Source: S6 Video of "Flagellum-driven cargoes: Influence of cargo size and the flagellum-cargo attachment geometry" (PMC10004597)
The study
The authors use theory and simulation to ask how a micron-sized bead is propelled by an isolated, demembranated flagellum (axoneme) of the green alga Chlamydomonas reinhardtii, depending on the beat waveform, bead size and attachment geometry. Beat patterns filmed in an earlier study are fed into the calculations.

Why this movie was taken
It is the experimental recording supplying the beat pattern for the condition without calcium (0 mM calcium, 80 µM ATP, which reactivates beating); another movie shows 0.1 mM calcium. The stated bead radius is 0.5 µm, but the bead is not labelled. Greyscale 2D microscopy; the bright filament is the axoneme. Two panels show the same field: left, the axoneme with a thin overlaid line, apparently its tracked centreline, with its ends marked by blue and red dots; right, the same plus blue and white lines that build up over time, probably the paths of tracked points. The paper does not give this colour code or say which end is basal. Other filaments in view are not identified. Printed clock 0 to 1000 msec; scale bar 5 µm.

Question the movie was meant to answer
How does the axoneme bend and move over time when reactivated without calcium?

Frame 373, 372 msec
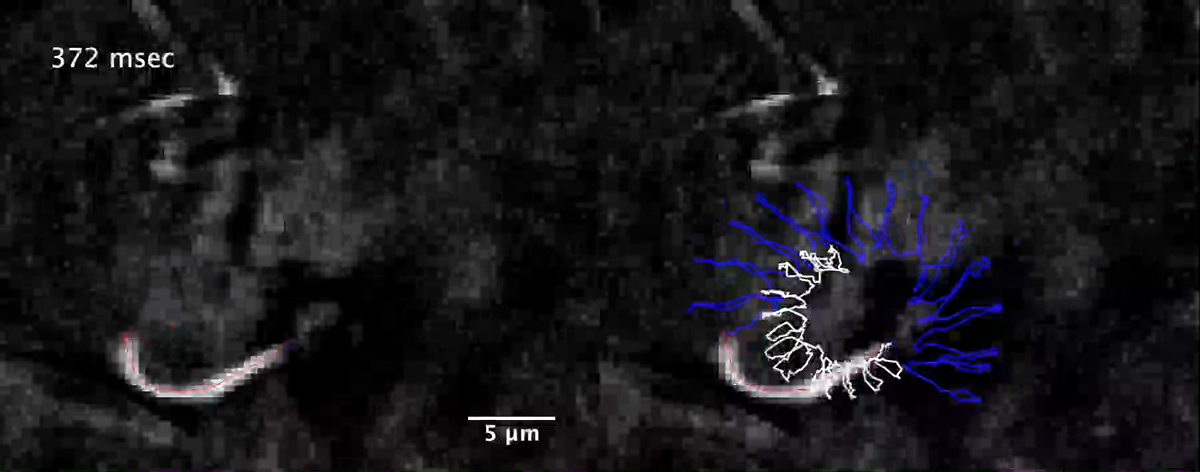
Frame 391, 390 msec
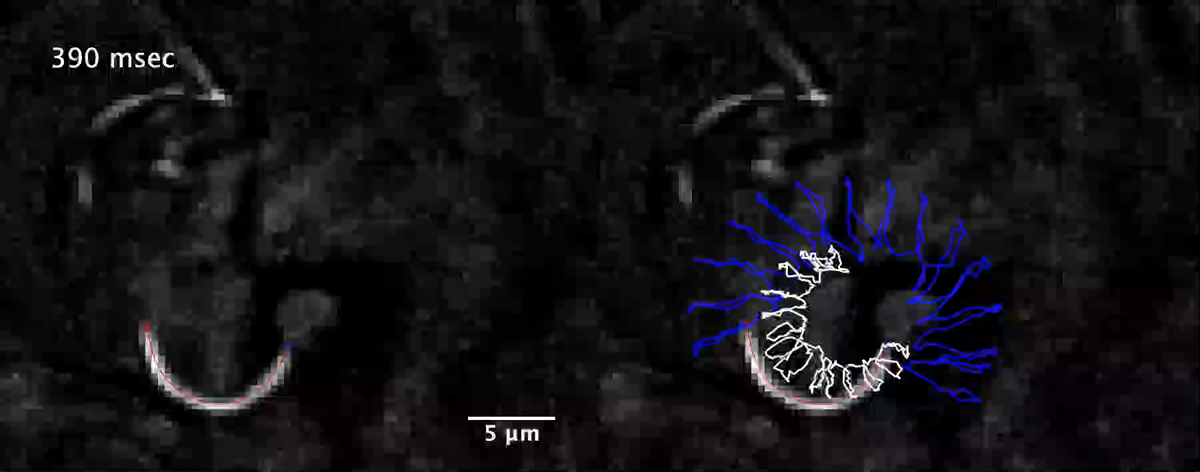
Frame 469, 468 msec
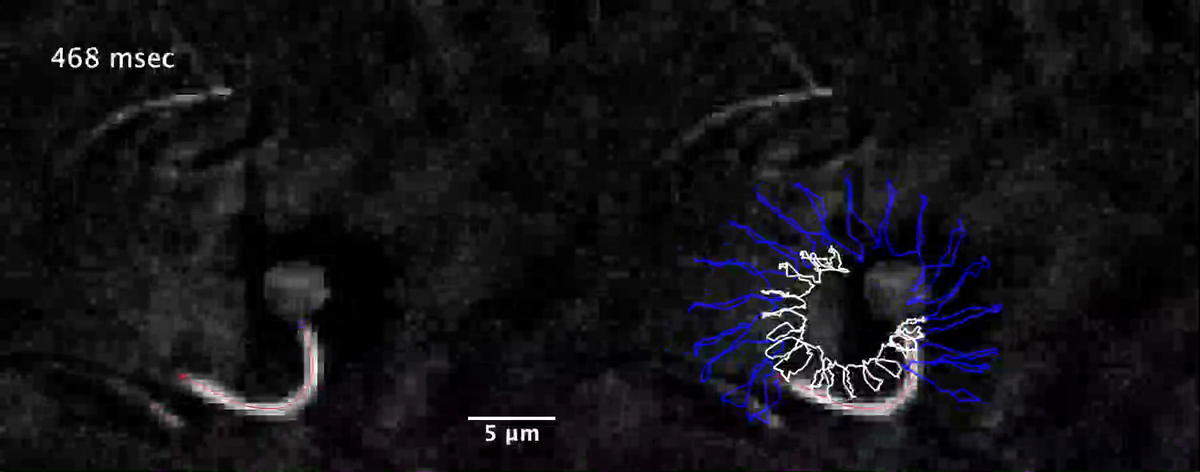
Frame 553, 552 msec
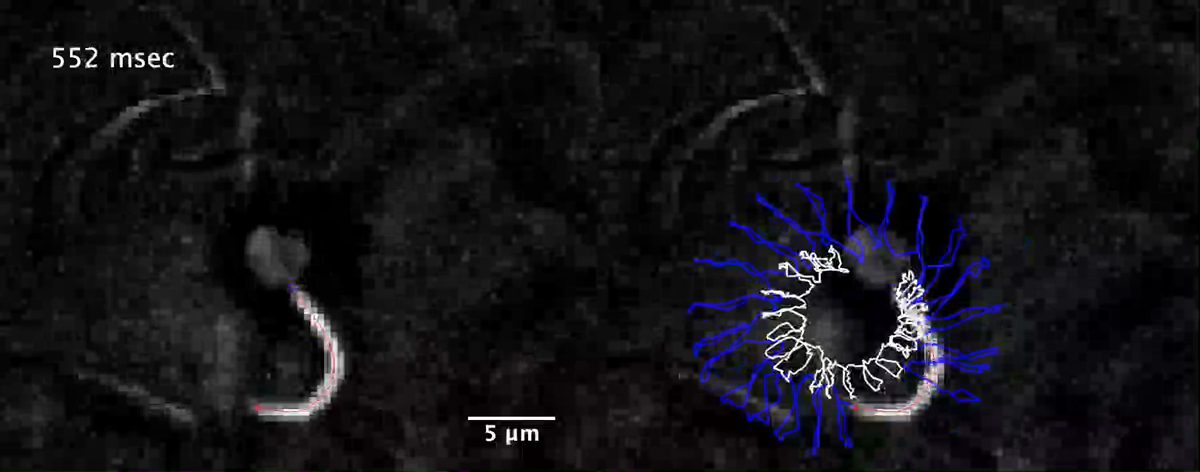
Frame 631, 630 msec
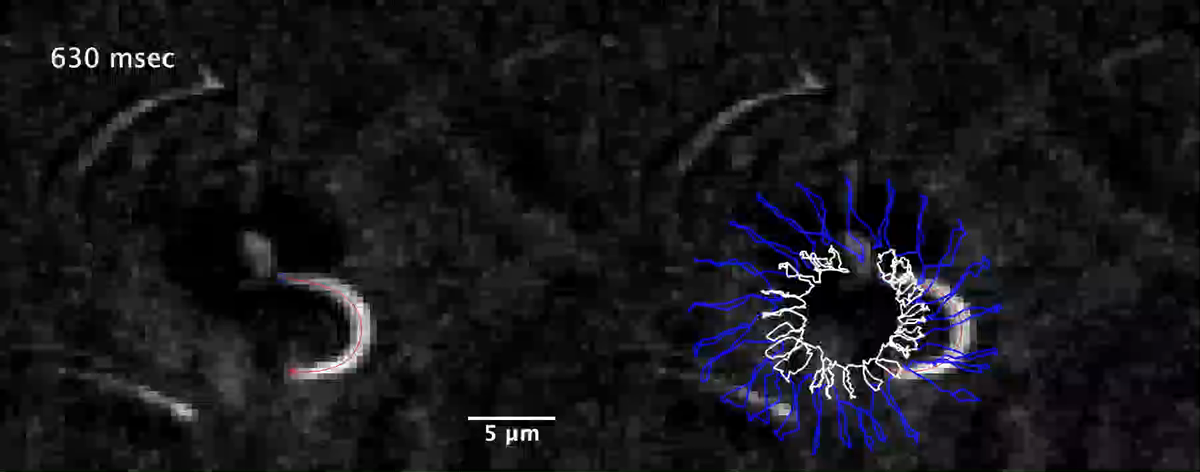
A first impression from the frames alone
The towed body seems to swing relative to the shaft once per beat, as if on a hinge and not a rigid joint. The notes say the body stays ahead of the circled end. Its direction from that end, however, appears to change with beat phase. In open shapes (400, 428, 484, 512, 542, 570 msec) the body lies toward the concave side of the end tangent, by roughly 15-40 degrees judged by eye. In hooked shapes it lies nearly on the tangent (390, 468) or toward the convex side (552, 600, 630, 656). The shaft end therefore seems to rotate under a body that follows only partly. A compliant basal link or viscous lag of the load could do this. Compliance matters because a rigid attachment angle transmits torque from load to flagellum while a hinge transmits much less, so turning predicted for a fixed geometry could be off. Caveats: these angles are eyeballed from stills, the body is defocused and sometimes two-lobed, and the drawn end may stop short of the true end.

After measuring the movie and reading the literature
Towed bead appears to swing on its flagellum
The blurred bead ahead of one beating flagellum changes its angle to the visible shaft once per beat and moves a few milliseconds before the shaft in all seven beats tested, which rules out simple trailing but does not decide between a hidden stretch of bending shaft and a flexible joint.

What could not be tested comes first. The true base of the shaft is hidden by the bead's halo and the bead carries no mark, so a hinge cannot be told directly from a hidden bend. My preferred explanation also did less well when held to the observed geometry.

What is seen, in one axoneme: the angle between the visible shaft end and the round body oscillates at 38.3 Hz with 20° amplitude and R2 0.69, against 0.23 in shuffled data. The paper's beat is 38.21 Hz. The swing survives other choices of centre, end and tangent. A centre from the dark moat gives a smaller 14°, and the body's apparent size pulses with the beat, so optics contribute.

The body direction leads the visible shaft in 7 of 7 complete beats, by 2-5 ms. This argues strongly against a load that simply trails: a lag-only model explains -7% of the variance.

Two causes remain serious. In the first, part of the shaft near the bead is not drawn and carries the same base-to-tip wave, at 1.96 ms/µm. A single time advance explains 79-83% of the variance and holds across halves (75-85%). Adding 1.8 µm of hidden shaft cuts position error from 0.657 to 0.395 µm and leaves a 0.60 µm straight-ahead offset, near the stated bead radius. Wide rings round the bead and masking of a bright basal sphere in a related study make a hidden end plausible. But with the shaft limited to the observed distance the score is only 0.4-0.73, and the best fits need a bead farther away than it is seen.

In the second, the joint bends. A hinge driven by sideways motion reaches 0.65 with physical drag and 0.77 unconstrained, yet trained on the first half it fails on the second (-0.13). The model is crude, so a compliant joint stays possible. Roll of an off-centre bead is untested.

S7 shows a lead in the same direction with weak coherence (R2 0.17). S1 could not be measured.

The paper assumes a fixed contact geometry and shows waves starting at the bead end. I found no body-to-shaft angle in the parts read. The nearest opened result is the beat-locked bend of the mammalian sperm neck. The swing is real in the image; I lean, at 0.45, to an effect of where the visible shaft stops, with a compliant joint at 0.30.

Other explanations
1. Compliant hinge at the visible end, bead swung by sideways motion of that end: 0.30. For: a drag-and-spring model reaches 0.65 with physical drag (0.62 from the dot) and 0.77 unconstrained, close to the distance-limited hidden shaft; it also gives an early phase. Against: fitted on the first half it fails on the second (-0.13; -0.28 from the dot), though 0.61 and 0.38 the other way; an untuned version predicts 10.5° against 17.5° seen; a free hinge with only slow rotation leaves 0.622 µm. The model omits hydrodynamic coupling to the shaft, so it is not excluded.

2. Roll or out-of-plane motion of an off-axis bead: 0.13. For: diameter pulses with the beat, R2 0.77; the paper says 2D imaging cannot settle attachment. Untested: no depth information.

3. Centroid shift from background subtraction or defocus alone: 0.08. For: the moat-based swing is smaller (14°). Against: it stays beat-locked.

4. Passive trailing (viscous lag behind the tangent): 0.02. Against: lead in 7 of 7 beats; lag-only relaxation explains -7%; a 2 ms delay worsens the error to 0.869 µm.

Remaining 0.02: other or mixed causes. Mixtures of the above are plausible.

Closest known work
Nearest: PMC8217517 (opened, passages): mammalian sperm head-neck angle changes about 45° with the tail beat through a compliant neck. Same beat-locked load-to-tail angle; differs in being a specialised, structurally resolved sperm neck.
PMC10004597 (opened, source): same recording and attachment question; fixed joint, no angle measured in the parts read.
PMC8323821 (opened, passages): same group, isolated flagellar apparatus; inverted, mean-subtracted phase contrast with the basal sphere masked before tracking. Supports a hidden end.
PMC6197291 (title and abstract only): bead on the tip of an isolated cilium, tracked in 3D.
Left as new: only the measured beat-locked angle and its lead in one recording (7 beats), with no established mechanism.

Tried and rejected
- Body direction equal to the visible tangent: 0.09 to -0.45 of variance depending on tangent position (h=0).
- Delayed tangent and lag-only relaxation: worse or negative.
- Straight hidden shaft: no gain (0.657 µm).
- Basal curvature as the controlling variable: correlation 0.16-0.32.
- My first draft put the hidden shaft at 0.65 and said a 3-4 ms advance was from the end itself; the 3.75 ms value uses a tangent 0.5 µm in. The like-for-like test lowered it.
- S1 measurements discarded after overlays showed bad outlines; a check returned no rows (wrong seed); a check failed on syntax.

